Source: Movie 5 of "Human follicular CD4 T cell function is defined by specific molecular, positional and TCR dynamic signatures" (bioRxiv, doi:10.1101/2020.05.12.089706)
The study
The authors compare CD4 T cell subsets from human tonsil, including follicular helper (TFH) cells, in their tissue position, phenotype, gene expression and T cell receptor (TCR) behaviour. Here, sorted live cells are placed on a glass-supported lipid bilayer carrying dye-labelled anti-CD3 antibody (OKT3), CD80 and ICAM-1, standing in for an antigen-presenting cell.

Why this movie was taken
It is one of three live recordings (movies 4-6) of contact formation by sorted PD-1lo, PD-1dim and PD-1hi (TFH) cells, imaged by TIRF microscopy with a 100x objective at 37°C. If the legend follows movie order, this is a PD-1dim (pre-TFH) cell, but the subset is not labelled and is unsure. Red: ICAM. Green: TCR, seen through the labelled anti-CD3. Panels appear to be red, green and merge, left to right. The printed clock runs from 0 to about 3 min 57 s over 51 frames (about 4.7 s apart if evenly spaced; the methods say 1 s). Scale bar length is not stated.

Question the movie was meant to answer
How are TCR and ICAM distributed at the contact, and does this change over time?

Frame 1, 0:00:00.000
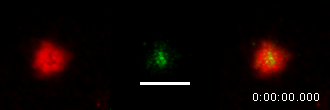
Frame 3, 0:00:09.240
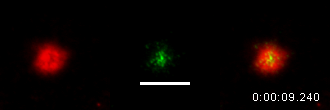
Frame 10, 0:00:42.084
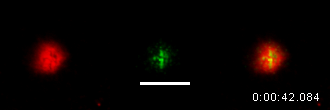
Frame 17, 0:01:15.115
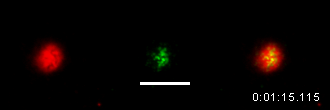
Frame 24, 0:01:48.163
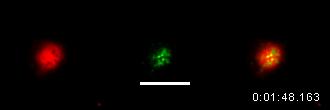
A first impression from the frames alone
TCR-adhesion segregation turns inside out: outer TCR excludes ICAM-1 while the brightest central TCR coexists with it. Seen: at 0:00 central TCR puncta tend to lie in ICAM-1 dips. From about 1:34, ICAM-1 gaps match outer TCR patches, while the brightest central puncta overlap the strongest ICAM-1. Established: TCR-anti-CD3 contacts are expected to be closer than LFA-1-ICAM-1 contacts, and a mature synapse clears ICAM-1 from the middle. Inference: size exclusion alone does not predict that the densest TCR would exclude least. Dense active LFA-1, stronger compression, or clusters too small to resolve may hold both at the core. Near-saturated ICAM-1 display is the main alternative.

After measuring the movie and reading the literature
Adhesion "inside-out" switch cannot be trusted: clipped display
In one T cell contact, receptor patches sit in gaps of the adhesion molecule ICAM-1 from the first frame, and the later loss of such gaps at the centre happens as the ICAM-1 display hits its brightness ceiling, so the movie cannot show whether segregation really turns inside out.

The test that would decide this, raw unclipped ICAM-1 under the central TCR, cannot be run on the display movie. What follows concerns one cell of unlabelled subset.

A T cell on a bilayer sorts short TCR-anti-CD3 bonds away from longer LFA-1-ICAM-1 bonds (established). The first reader saw this rule reverse: outer TCR patches exclude ICAM-1, the brightest central TCR shares its place with it.

The outer part holds. TCR patches oppose ICAM-1 far more than rotated copies of the image would. This does not start at 1:34: correlation is -0.45 in the first eight frames, and later only the dips deepen. Early central dips lie under 8 of 18 bright puncta.

The central part cannot be settled. Late dips are 0 of 56, but as the footprint shrinks and its centre brightens, over half of core pixels and most bright central puncta reach the display ceiling, where a dip cannot appear. Adding a central dome to the early frames and clipping at the matched level abolishes all central dips while sparing outer ones. In movie 4, where central exclusion is plain, clipping also weakens it. Unclipped core pixels still show opposition late (-0.31 to -0.46), but these are few and near the core edge; at the very centre almost none remain.

Several results go the other way. Uniform clipping at the matched level leaves 39% of dips. No simulated dome at that level reproduces the preference of bright TCR for the brightest plateau (0.84 against 0.40 clipped, simulated 0.51 against 0.59), although rotation of the image explains part of it. Core correlation also weakened before clipping. Real co-enrichment of ICAM-1 and TCR at the centre therefore stays possible.

Neither other synapse movie shows the switch (0 of 2). Movie 4 has TCR in a deep ICAM-1 hole; movie 6 overlaps centrally from the start, with doubtful alignment.

The paper uses these movies to say that TFH cells do not centralise TCR. Figure 5A already shows TCR in ICAM-1 gaps; co-distribution is not measured in what I read, and Figures 6 and 7 carry no ICAM-1 images. Active LFA-1 is higher in pre-TFH and TFH cells, which makes a dense core plausible but does not test it. Integrin-ringed TCR clusters (PMC4923147) and contacts without a central cluster (PMC3421155) are known.

Verdict: outer segregation is real and ordinary. The inversion is most simply a clipped, contracting core (about 55%, inferred); real central coexistence is the chief rival (about 28%).

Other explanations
(1) Real co-enrichment of ICAM-1 with dense TCR in the core, intermixed below resolution: about 28%. For: points (c) and (e) above. Against: anticorrelation survives in unclipped core-edge pixels; at the clipped centre it is untested. 
(2) Blur of small crowded clusters: about 12% as main cause, likely contributor. Blurring early red by 1.5 px cuts dips >5% from 44% to 11% but leaves core correlation at -0.46, so it does not explain the late correlation. 
(3) Green-to-red bleed-through: under 3%. Outer TCR 150-177 sits on red near 131-150; movie 4's brightest TCR sits on red 62-74. 
(4) Misregistration of the main movie: under 2%. Outer anticorrelation peaks at dy=1, dx=0 early and late. No beads. 
(5) Membrane height or compression, active LFA-1: mechanisms, untested here; no height or LFA-1 image accompanies the movie.

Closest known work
Nearest: PMC4923147 (opened, passages), review of TCR microclusters ringed by LFA-1; same: TCR in integrin gaps; differs: rings vanish before centralisation. What would be left as new is only central TCR/ICAM-1 coexistence beside outer exclusion, which is unproven here. 
PMC3421155 (opened, passages): segregated TCR and LFA-1 microclusters form early, Myh9 knockdown prevents cSMAC/pSMAC; same: no-cSMAC contacts; differs: mouse, perturbed. 
PMC5376635 (opened, passages): stable LFA-1/ICAM-1 binding in the inner pSMAC near the cSMAC; differs: beside dense TCR, not within it. 
PMC8343233 (opened, passages): LFA-1 level and TCR segregation in Jurkat; differs in cell and direction. 
PMC8587899, PMC10776856: seen in search only.

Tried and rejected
Onset of outer exclusion at 1:34: rejected, present from frame 1 though deepening. Uniform clipping alone: rejected, leaves 39% of dips at the matched clipped fraction and hits outer correlation harder. Blur alone: does not lower core correlation. Bleed-through: rejected. Gross misregistration: rejected. Repeated frames: none. Movie 6 as support: not accepted, a (-2,3) px offset turns its late core correlation from +0.19 to -0.75, though not so in early frames. Positive control: movie 4 centre gives dips of about 0.50-0.61.

